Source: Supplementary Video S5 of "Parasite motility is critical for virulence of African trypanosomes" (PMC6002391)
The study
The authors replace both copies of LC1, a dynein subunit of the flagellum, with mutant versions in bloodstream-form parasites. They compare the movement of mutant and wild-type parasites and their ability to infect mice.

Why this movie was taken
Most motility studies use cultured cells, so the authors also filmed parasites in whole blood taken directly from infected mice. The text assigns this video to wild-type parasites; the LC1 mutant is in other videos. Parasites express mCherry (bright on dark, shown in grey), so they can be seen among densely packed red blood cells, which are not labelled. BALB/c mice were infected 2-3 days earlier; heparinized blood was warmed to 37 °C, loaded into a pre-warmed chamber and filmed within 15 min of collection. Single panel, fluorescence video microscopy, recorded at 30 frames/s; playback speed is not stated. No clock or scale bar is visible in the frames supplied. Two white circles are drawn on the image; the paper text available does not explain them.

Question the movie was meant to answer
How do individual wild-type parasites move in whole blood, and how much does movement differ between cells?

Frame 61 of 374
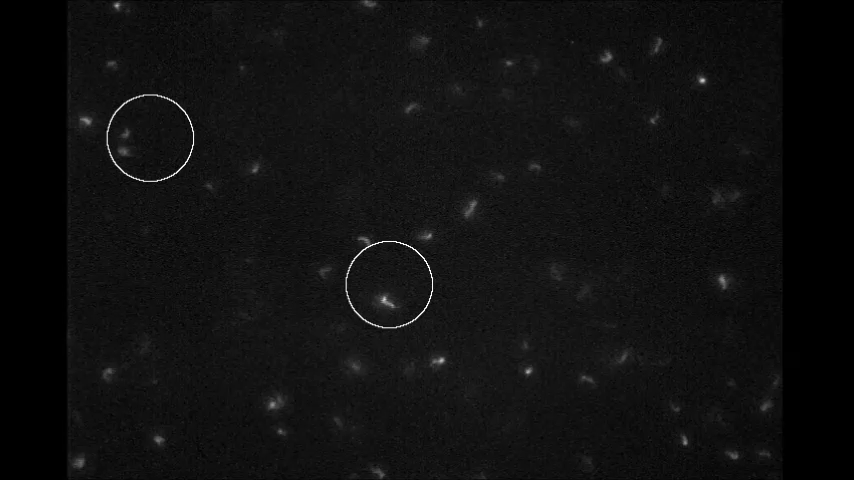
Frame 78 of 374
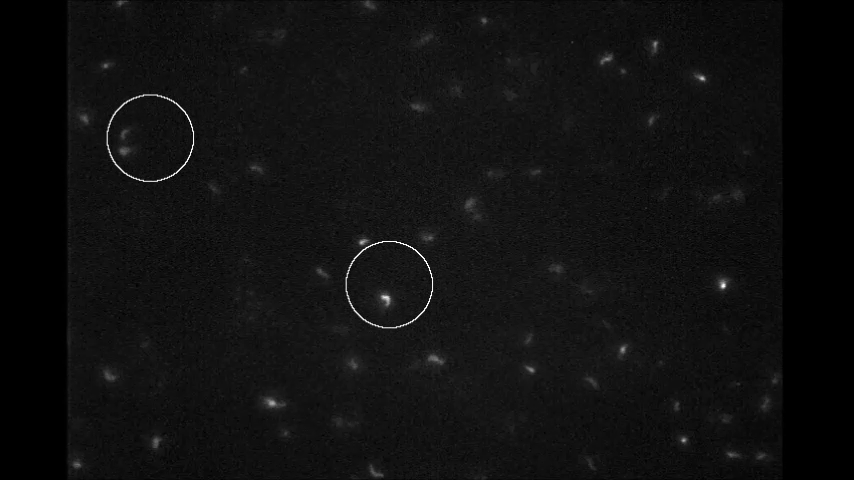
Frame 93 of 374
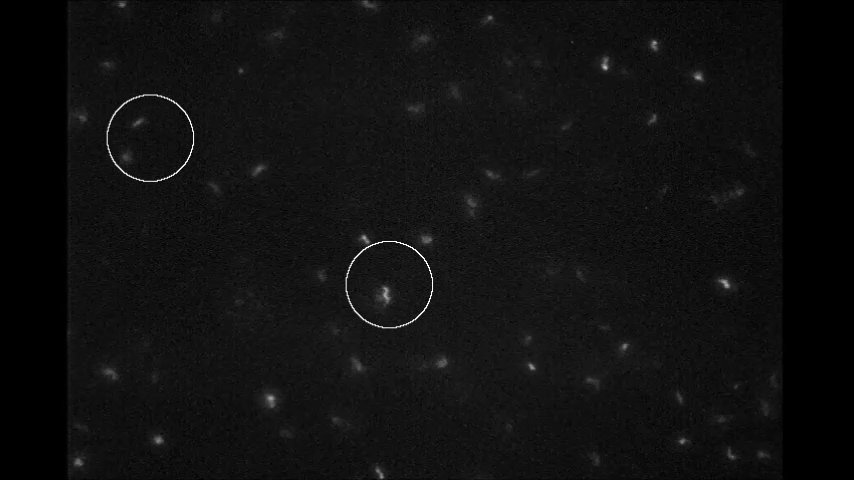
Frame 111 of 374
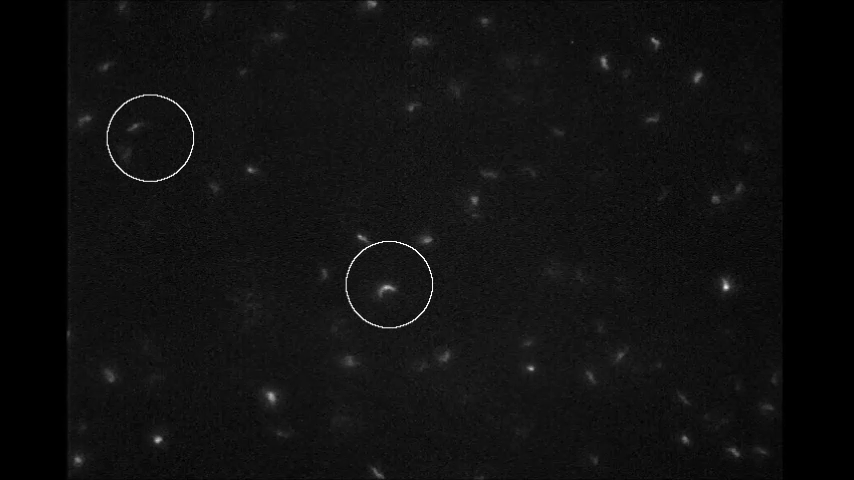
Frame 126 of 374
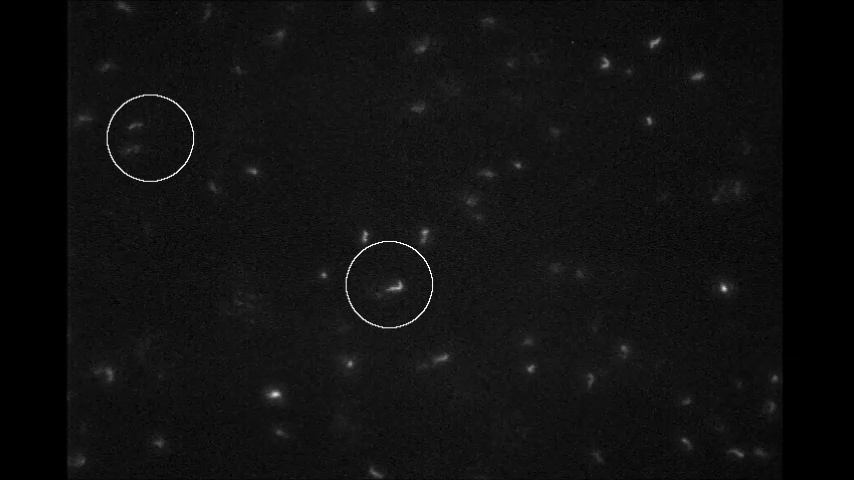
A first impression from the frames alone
Many wild-type parasites bend constantly yet stay on one spot for about 10 s. The frames show cells going through rods, hooks, arches and spots while their centres hold position. The central cell's two neighbours keep almost the same positions relative to the drawn circle from first to last frame. The notes' tally has about a third of followed signals staying within half a body length of their start. Published work cited in the notes describes mostly persistent swimmers in fresh infected blood, so active motors with so little travel are unexpected. Inference: such cells may sit in pockets between packed red cells, be held at one end by glass or a red cell, or alternate beat directions so that progress cancels. A held cell should pivot about a fixed end, whereas a caged cell should jiggle about its centre.

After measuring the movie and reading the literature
Beating blood parasites mostly stay in place
In this film of blood from an infected mouse, 27 of 43 followed normal sleeping-sickness parasites kept wriggling yet never went further than about one body length from their start in ten seconds, which the authors themselves describe in their text and in the video legend.

First, what could not be tested: these movies do not show individual red cells, depth, beat direction, or the effect of dilution or chamber coating. The cause of the confinement is therefore inferred.

What is seen is sound. In S5, 27 of 43 wild-type parasites followed for at least 250 frames never went more than one projected body length from their start, and 11 never more than half. They are active: smoothed paths total about four body lengths and the named cells change between rods, hooks and end-on spots. There is no drift or frame repetition, and the same tracker follows both circled cells over about 2.7 body lengths. Long tracks favour slow, in-focus cells, so confinement is probably overstated.

The count does not generalise fully. In S4 only 12 of 31 cells stayed within one body length, and in S1 about 4 of 10 over 6.4 s. The LC1 mutants were more confined, 13 of 14 and 22 of 29. Many wild-type cells overlap the mutant range, but the populations differ.

The reader proposed caging, holding by one end, or cancelling reversals. My first pivot test looked decisive against holding, but failed when the synthetic anchored cells were allowed to tilt out of the plane. A second index, comparing the two ends, was met by 24 of 27 near-stationary S5 cells, 59 of 75 free synthetic cells and 13 of 75 anchored ones. That disfavours anchoring as the general cause but cannot clear individual cells. Caging and free tumbling look alike here. Wild-type cells in culture medium also average only about one body length in 10 s, which suits ordinary tumbling. Yet their displacement accelerates with time whereas that in S5 does not, so blood may shorten directed runs. I favour ordinary tumbling and reversal at about 65%.

The finding is not new. The Results state that most cells remained very close to the point of origin and oscillated, citing this video; the Discussion contrasts this with earlier work; the legend repeats it and explains the circles as travelling cells. The nearest independent paper, Bargul and colleagues, had already defined tumbling cells in fresh mouse blood as staying inside a 25 µm circle for 16 s. Fig. 1, Fig. 2, Fig. 3, Fig. 4 and Supplementary Fig. S1 plot displacement only for cultured cells. What is left is a set of counts from few animals and one focal plane.

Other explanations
Tests not possible with these movies: red-cell position, depth, dilution, uncoated chamber, beat direction.
1. Held by one end, as the main cause, about 10%. My first test (steadier end versus centre) failed its check: flat synthetic pivots gave about 0.23, but foreshortened 3D pivots gave median 0.97 (5-95%: 0.22-1.59), overlapping free cells at 1.53 (1.09-2.27) (also). The real values (median 1.72) therefore do not exclude anchoring. A second index, steadier end/looser end of at least 0.85, was met by 13/75 synthetic pivots, 59/75 free cells and 24/27 near-stationary S5 cells (S4 9/12). This disfavours anchoring as the general cause under that model, but cannot clear any single cell; 3 S5 and 3 S4 cells fall below. Chambers were poly-glutamate coated.
2. Caged between packed red cells, as the main cause, about 15%. Centre jiggling fits, as does the non-accelerating MSD in S5; red cells are not visible in this movie.
3. Mostly travel in depth, about 7%. Slow intensity CV 0.17 argues only weakly against it.
4. Drift, frozen frames or tracker failure: under 3%. Real movers are detected.

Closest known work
Nearest: PMC6002391 (source, opened): same observation, in words; left over are only counts.
PMC4752354 (passages opened; 2016): in fresh infected mouse blood, tumbling cells stay inside a 25 µm circle for 16 s and do not move much beyond a body length; fractions of tumbling, intermediate and persistent cells scored. Same behaviour; different strains, wet films, immunosuppressed mice. The source summarises its T. brucei result as about 30% sustained and about 45% interrupted translocation.
PMC3499580 (passages opened; 2012): variable motion in culture, tumbling from beat reversal, backward swimming in tight obstacles; stresses efficient forward swimming among blood-like obstacles.
PMC6759355 (passages opened; T. carassii): posterior-end anchoring to blood cells and glass. Different species; not demonstrated or excluded here.
PMC3116898 (opening only): cells with little net displacement are more bent.

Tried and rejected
End-versus-centre pivot test: withdrawn as evidence, because realistic foreshortened controls overlap. Claim that culture MSD makes a blood effect unnecessary: withdrawn, because curve shapes differ. Claim that most wild-type cells stay within one body length in every movie: rejected (S4 12/31, S1 about 4/10). Drift, repeated frames and tracker blindness as artefacts: rejected. Beat direction and frequency not attempted at 30 fps.

